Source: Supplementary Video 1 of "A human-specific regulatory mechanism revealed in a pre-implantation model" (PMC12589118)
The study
The authors use human blastoids, 3D stem cell-based models of the blastocyst (the pre-implantation embryo), to test what HERVK LTR5Hs, an endogenous retrovirus element found only in apes and humans, does in early human development.

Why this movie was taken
It is part of the basic description of the blastoid protocol. Wild-type human naive pluripotent stem cells (no perturbation, no fluorescent marker) were plated as single cells in an Elplasia 24-well plate, whose microwells can be imaged from below. They were plated in N2B27 with the ROCK inhibitor Y-27632, changed to PALLY medium after about a day, and to medium with LPA at 72 h. Grey-scale transmitted-light view, single panel; each dark-rimmed oval is one microwell. Imaged at 37 °C and 5% CO2. The printed clock gives time after plating, 80:00:00 to 103:00:00 (h), in 24 frames, about 1 h apart. No scale bar is seen in the frames supplied.

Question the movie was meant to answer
How do the contents of the microwells change in shape, size and appearance over this period, and how much does this vary between wells?

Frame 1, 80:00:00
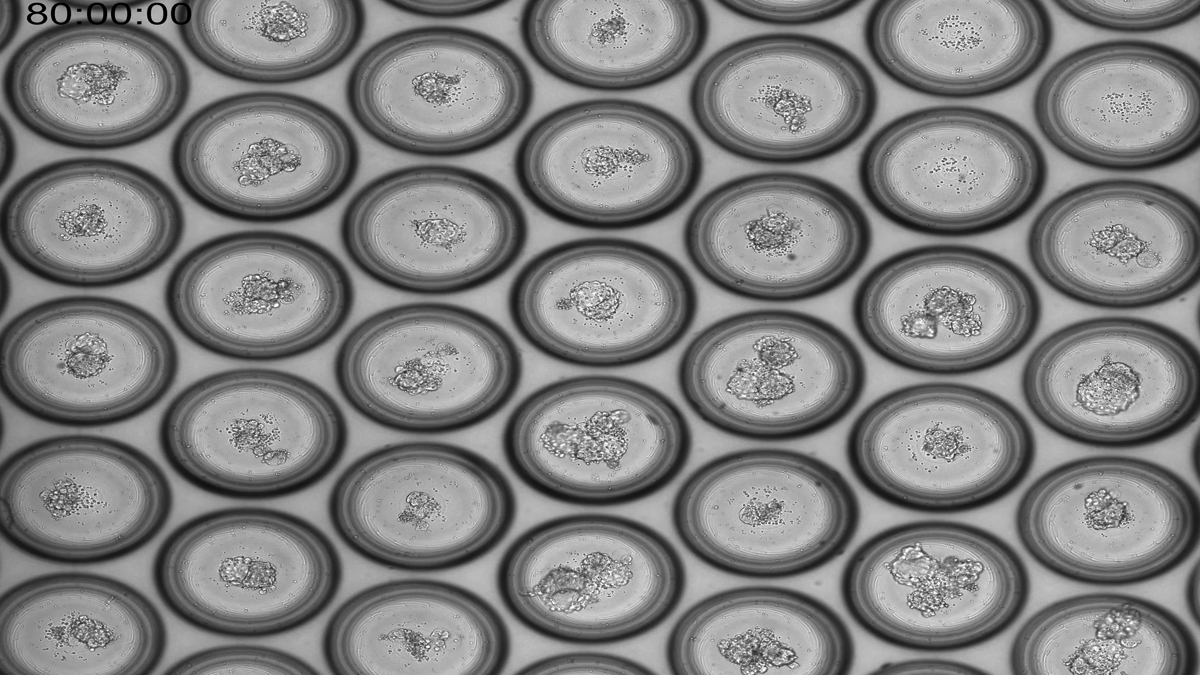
Human naive pluripotent stem cells, plated singly, have gathered in each microwell and are being pushed toward a blastocyst-like form. In other work, PALLY blocks ERK and TGF-β signalling, which frees naive cells to become trophectoderm, while its LPA suppresses Hippo signalling so that YAP drives that fate in outer cells (PMC8791832). Those cells then polarise, seal tight junctions and pump ions inward; water follows and opens a cavity, leaving an inner cluster of epiblast-like cells, with hypoblast-like cells arising later. This unperturbed run asks how reliably that happens from well to well. Without markers, fate can only be inferred from shape.

At 80 h, about 8 h after the switch to LPA without the PALLY inhibitors, most aggregates are compact, granular and knobbly, with rounded cells bulging from their edges. Several have already split into a paler half and a denser granular half, including the upper-left body, the mid-height leftmost one, the lower-left oval and the large right-edge one, so cavity formation has probably begun there. The wells already differ: some hold several joined clumps, others one small cluster, and three near the upper right only scattered specks. These specks, also ringing many aggregates, are probably remains of cells that died after plating. Uneven seeding and survival probably set the differing starting sizes.

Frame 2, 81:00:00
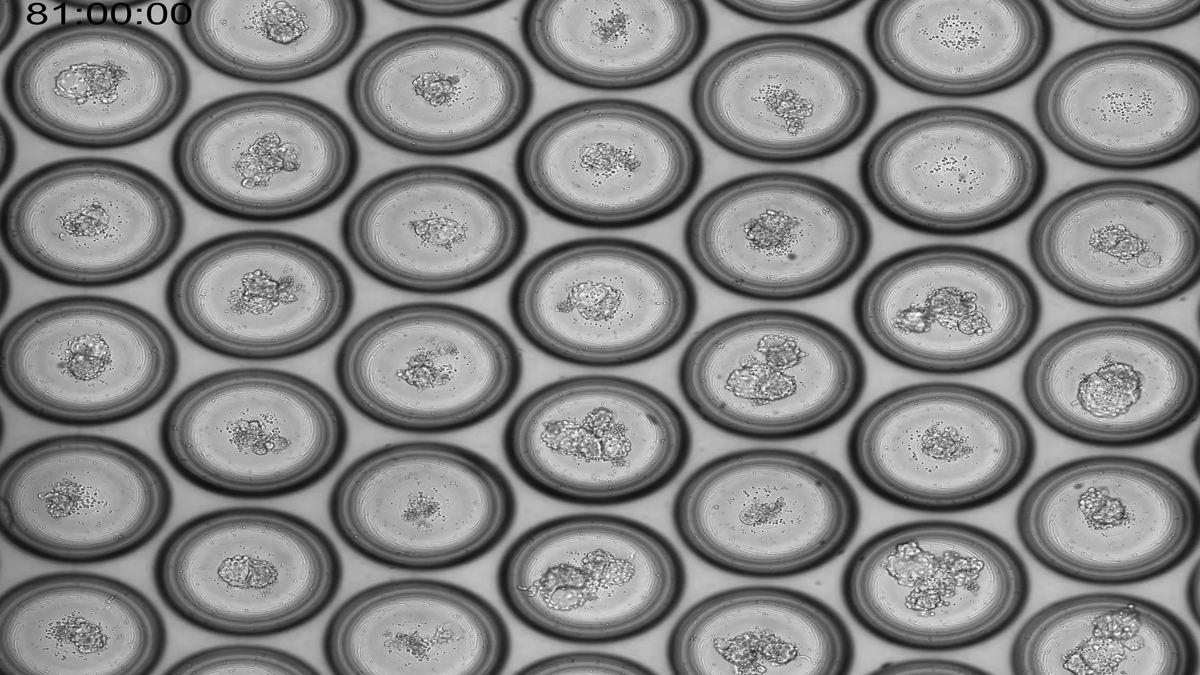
The aggregates are still remodelling, and those that already had a pale side are becoming more like fluid-filled epithelial structures. In the upper-left well, the pale half seen at 80 h is rounder and its edge smoother, while the granular half stays put beside it. A paler centre also shows in one of the small central aggregates. Such pale areas probably mark fluid held behind newly sealed outer cells, and because the dense half keeps its place, a tumbling aggregate is a weaker explanation in the upper-left well.

In the lower left, the aggregate with one pale and one dense lobe has become a smoother oval, as expected if cadherin adhesion and cortical actomyosin tension pull cells together, though a sharp line still separates the lobes. Where several clumps share a well, their lobes have shifted against each other but not fused into one body. A small cluster low in the third column has lost its rounded upper lobe and now looks like loose granules, so it may have collapsed or be dying. The speck-only wells are unchanged, consistent with debris. Most other aggregates have hardly grown, so any cavity formation is unsynchronised between wells.

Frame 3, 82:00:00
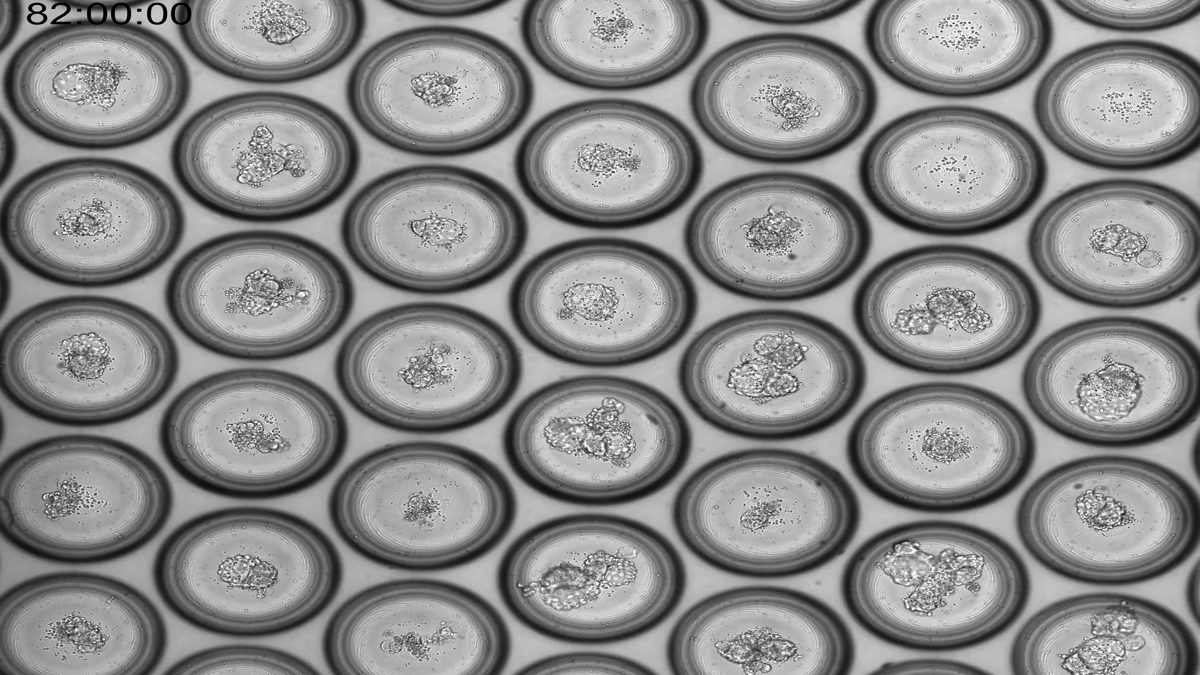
The larger aggregates keep an uneven internal layout, as expected if fluid is collecting on one side, though this is still an inference from shape. In the big aggregate at the right edge, the body has lengthened slightly. Its lower part is paler and its darker, granular material stays as a cap at the top, where it was two hours ago, perhaps a growing cavity beside a denser cell mass. Specks on the well floor beneath it add some of the grain. The pale swelling in the upper-left well has also persisted and rounded, which favours a real cavity over a passing view.

In the three-clump well, the lobes have become more compact and distinct, so cohesion within each clump is outpacing fusion between them. The aggregate above the large one keeps its cleft between two lobes, and the thin-walled, clear vesicle attached to it persists with little growth.

The small cluster low in the third column remains granular, so its loss of form was not just a turn. The debris-ringed one in the fifth column, by contrast, still shows a compact, rounded group of cells. Speck-only wells have not changed.

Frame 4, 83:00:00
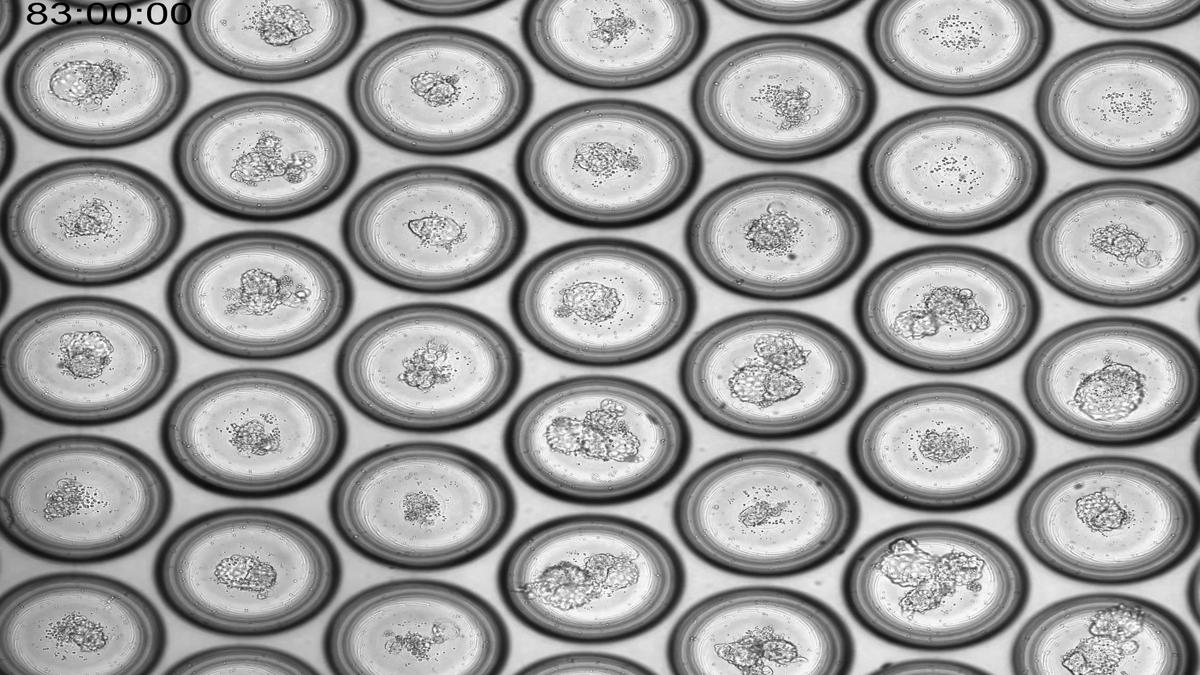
The aggregates are still tightening and rearranging, and a few are gaining the smoother, continuous margin expected as outer cells flatten and join into an epithelium. In the upper-left well, the pale swelling has a cleaner, rounder edge beside its dense granular side, which strengthens the case for a fluid-filled cavity. The field is brighter overall, so contour is safer evidence here than paleness.

In the central multi-lobed well, neighbouring lobes have pressed together and the gaps between them have narrowed. Adhesion is probably drawing them into contact, though boundaries remain visible and true fusion is not shown. In the second column, near the top, the branched clump pulls its upper arm in a little while the rounded, clear-walled cells at its side swing away from it, so its parts are only loosely joined.

The large right-edge aggregate has widened and rounded, and its dense cap still sits on the same side while the lower part stays paler, so the cavity-and-cell-mass reading holds. The smallest debris-ringed clusters have barely enlarged, and speck-only wells remain inert.

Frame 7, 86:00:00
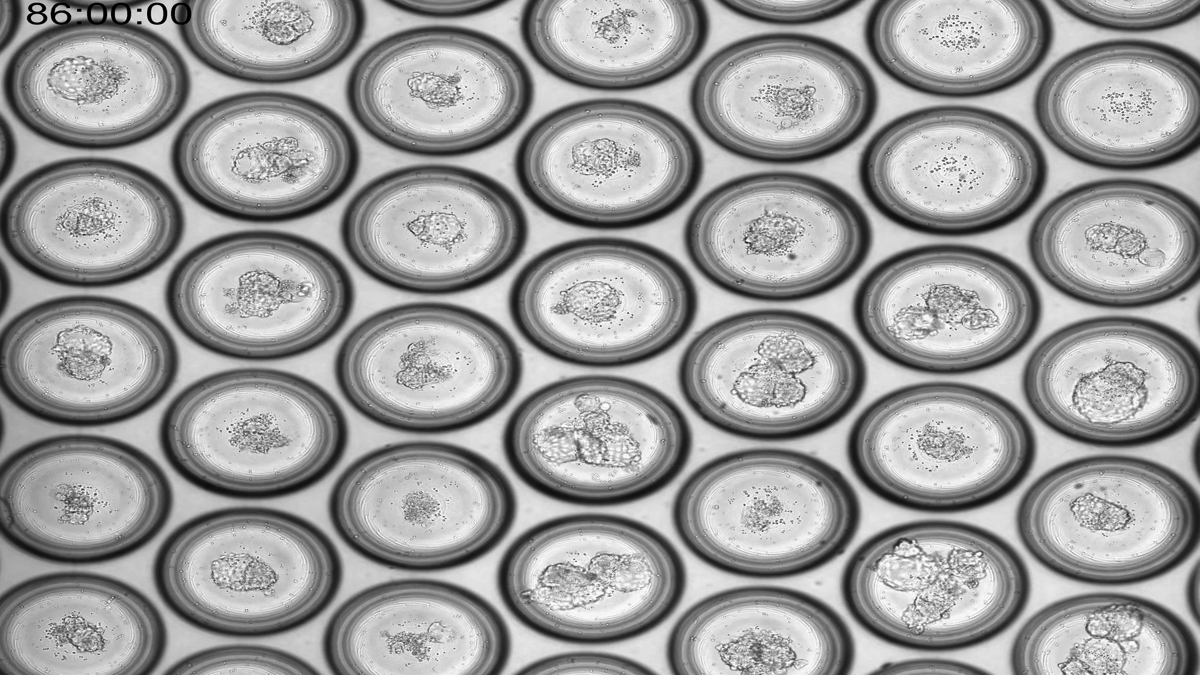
Many aggregates are moving from knobbly clumps toward smooth-walled, swelling bodies, and this is not confined to the largest. Isolated bodies gain roughly a tenth in outlined area over these three hours, a small third-column one as much as bigger ones, while the clusters buried in debris stay flat. In the central multi-lobed well, the lobes have enlarged, become paler and rounded up hour by hour, and now meet along a sharp cleft. The aggregates in the well below it show the same smoothing. Outer cells are probably flattening and sealing while fluid collects inside, but spreading or proliferation could add area too.

Adhesion holds loose pieces without yet absorbing them: the branched clump in the second column has pulled its upper arm against its body, where it still protrudes as a knob, while a pale area opens inside. The clefts elsewhere suggest that neighbours stick together without merging their interiors.

At the right edge, the granular cap on the large body now stands out as a bulge because the paler part below has swollen, as a dense inner cell group would beside a filling cavity, although an attached clump could look similar. The upper-left body keeps its pale swelling and its dense side.

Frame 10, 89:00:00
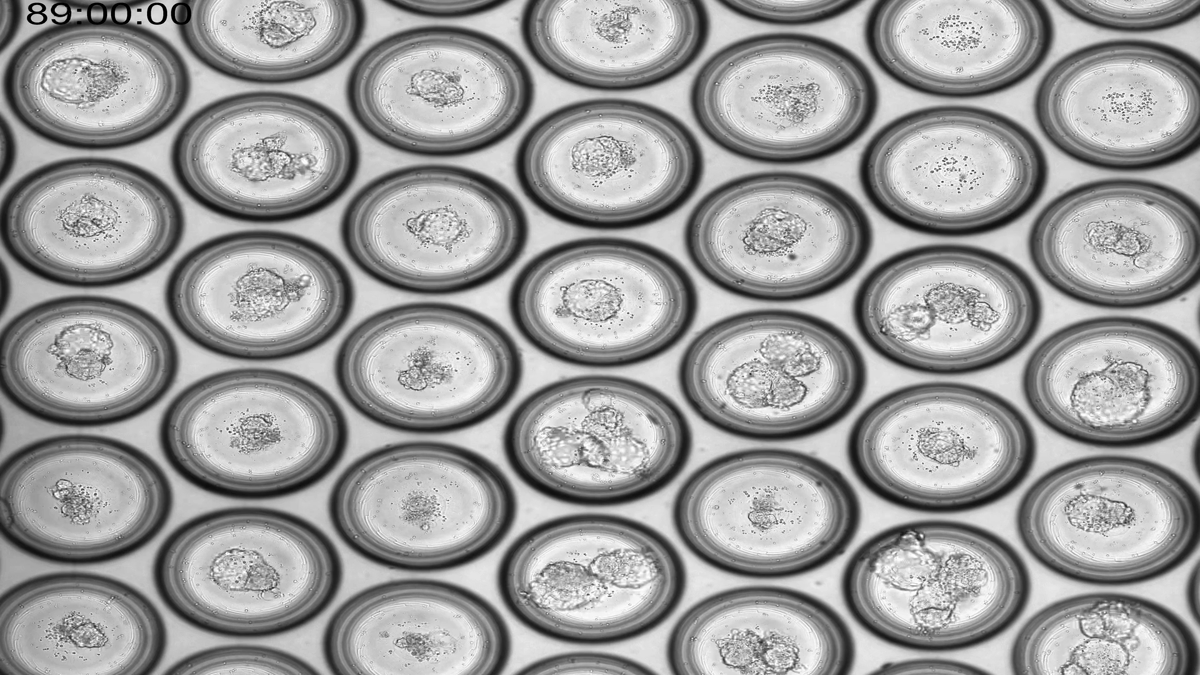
Many aggregates are sealing and inflating, and several now have distinct pale and dense parts. In the upper-left well, the swelling has rounded hour by hour into a smooth, thin-edged body, as expected if its outer cells form a tight epithelium holding pumped-in fluid. Beside it sits the same granular cell mass as before, with looser grains, probably debris, clinging to its far side.

In the central pair, the lobes have enlarged and their pale parts carry many small, bright round spots. These could be separate fluid pockets, since in mouse embryos microlumens coarsen into one cavity (PMC8445475), or outer cells that each focus light; no merging is clear here. In the lower-left oval aggregate, the pale lobe has swollen beside the dense one, which was there from the start, so the contrast grows by filling of the cavity side. The dense part is perhaps an inner-cell-mass-like group.

The clear vesicle attached to the aggregate above the large right-edge one has itself widened by about a third since 80 h. Its outline is faint but still nearly full-sized, so its wall is thin rather than collapsed. Some small clusters have tightened into compact lobes among the debris, so they still contain cohesive, probably living cells.

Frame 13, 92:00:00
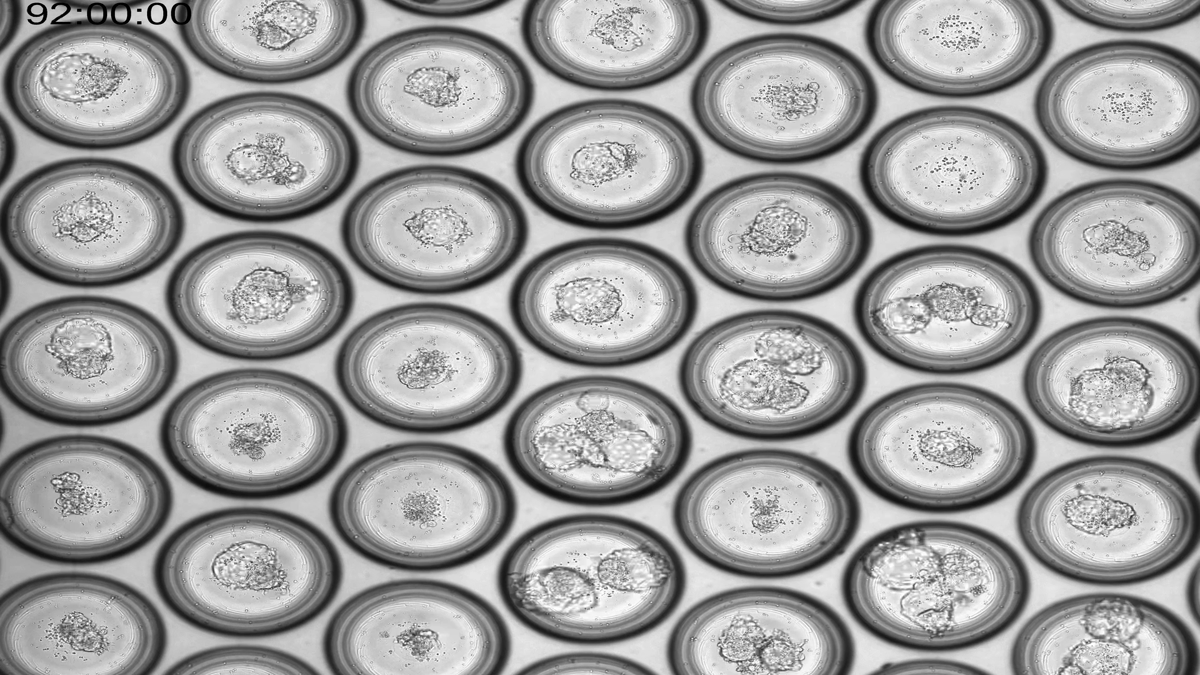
The aggregates keep expanding, and more of them now pair a pale, rounded swelling with a denser cell group, as expected if a sealed outer epithelium is holding fluid beside inner cells. In the leftmost column, the mid-height aggregate's pale, smooth dome swells further above its granular part. The mid-sized body near the top of the fourth column opens a clear space beside a compact group at its wall between 90 and 92 h. Above it, at the top edge, a small loose cluster does the same, pushing out a clear, thin-walled swelling by 92 h, so a small start does not prevent cavitation.

Thinner vesicles fail. The clear one above the large right-edge body and another on the debris-rich cluster low in the third column both deflate between 89 and 90 h, probably because their walls leak or rupture.

In the lower two-body central well, the bodies bulged while touching, then drew apart between 91 and 92 h. Their contact was therefore weak adhesion, not fusion, and expansion or rolling probably broke it. Both now show a compact, round cell group beside paler material, resembling an inner cell mass.

Bright spots dot many swollen walls at fairly regular spacing and could be individual outer cells focusing light. The most debris-bound clusters have barely grown.

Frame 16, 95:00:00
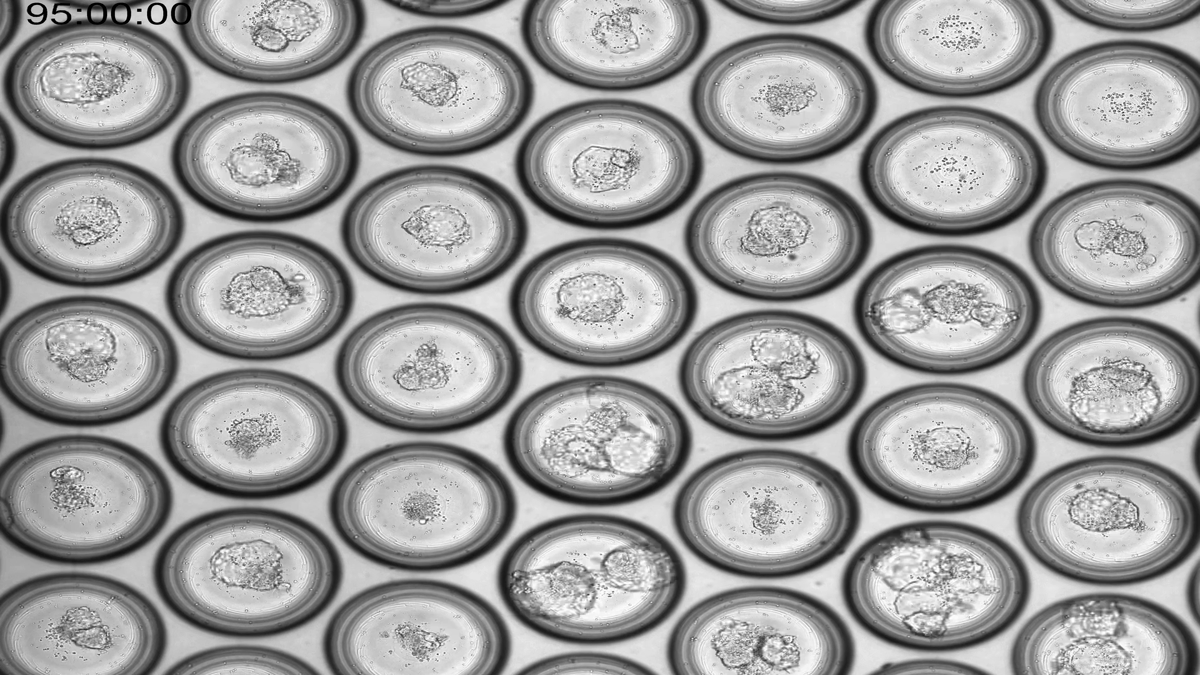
Cavity-like swelling continues in large and small aggregates alike. In the right-edge column, the small aggregate near the top had begun to pale on one side by about 91 h, and by 94 to 95 h that side is a smooth, clear, thin-walled vesicle beside its granular part. The small body at the top edge of the fourth column holds and enlarges its clear swelling, and small clusters in the two left columns and near the middle show rounder, paler lobes. Even a few cells can probably seal and trap fluid, although a tiny vesicle need not contain an inner cell group.

In the lower central two-body well, the compact round group in the right-hand body persists beside its pale swelling for all three hours, which favours an inner-cell-mass-like cluster over a passing view. In the multi-lobed well above it, the right lobe, which has been inflating for hours, rounds further into a smooth, pale body, consistent with rising fluid pressure, while its neighbours stay lumpy. Identical medium is therefore still giving different outcomes, even within one well. The speck-only wells remain inert: their specks have not shifted since the start.

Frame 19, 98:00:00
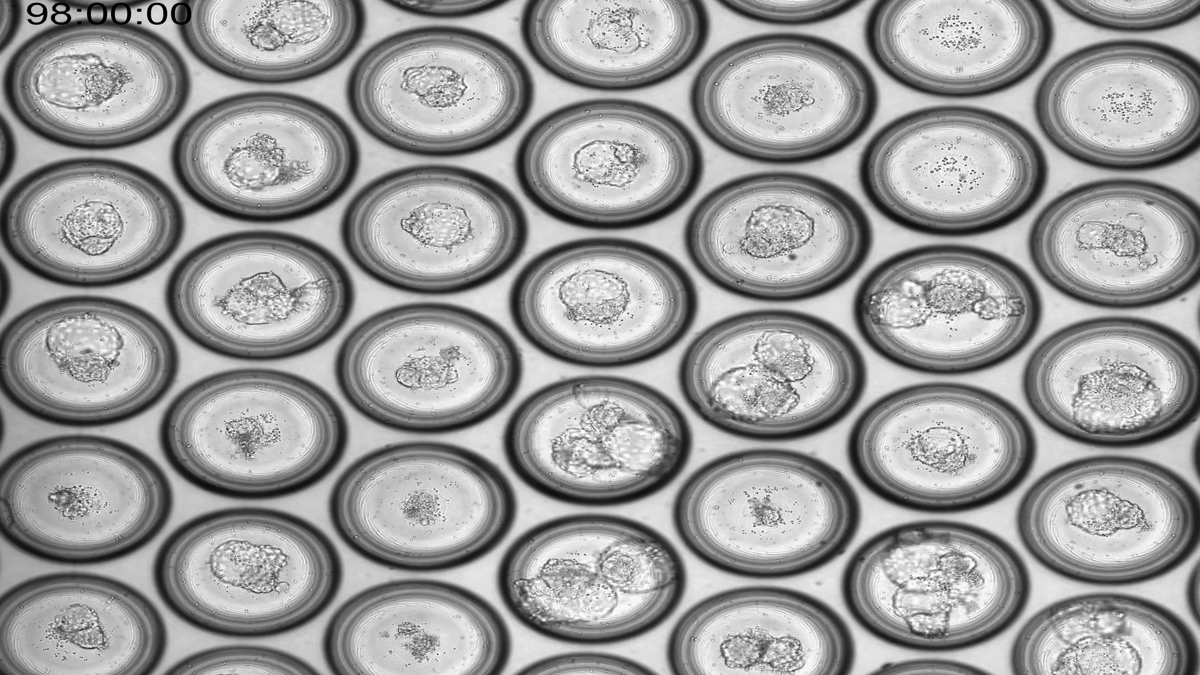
Most aggregates hold or enlarge their swelling over these three hours, with outlined areas of well-isolated bodies rising by 6 to 9%, as expected if a sealed epithelium keeps pumping. The exception is the largest: the right-edge body reaches its greatest width at 97 h and is about 8% narrower in its lower, pale part at 98 h, perhaps the start of a leak.

In the central pair, the upper body loses its knobbly outline by 97 h and becomes a smooth oval, pale at one end with a compact granular group at the other. That group is the dense lobe it has carried since the start, so adhesion and surface tension have probably rounded the whole body up around an inner-cell-mass-like cluster. In the small debris-ringed aggregate to its right, a clear dome that arched over dense cells at about 94 h persists, consistent with a true cavity.

Elsewhere, the bright rounded cells on a small left-column cluster turn dark and blurred by 98 h, which fits their rolling out of focus and does not show that a vesicle was lost. The clear vesicle near the top of the right column flattens slightly but stays pale, so even a small swelling can be held for hours.

In the lower central well, the two separated bodies touch again by 97 h, keeping a sharp boundary that argues against fusion.

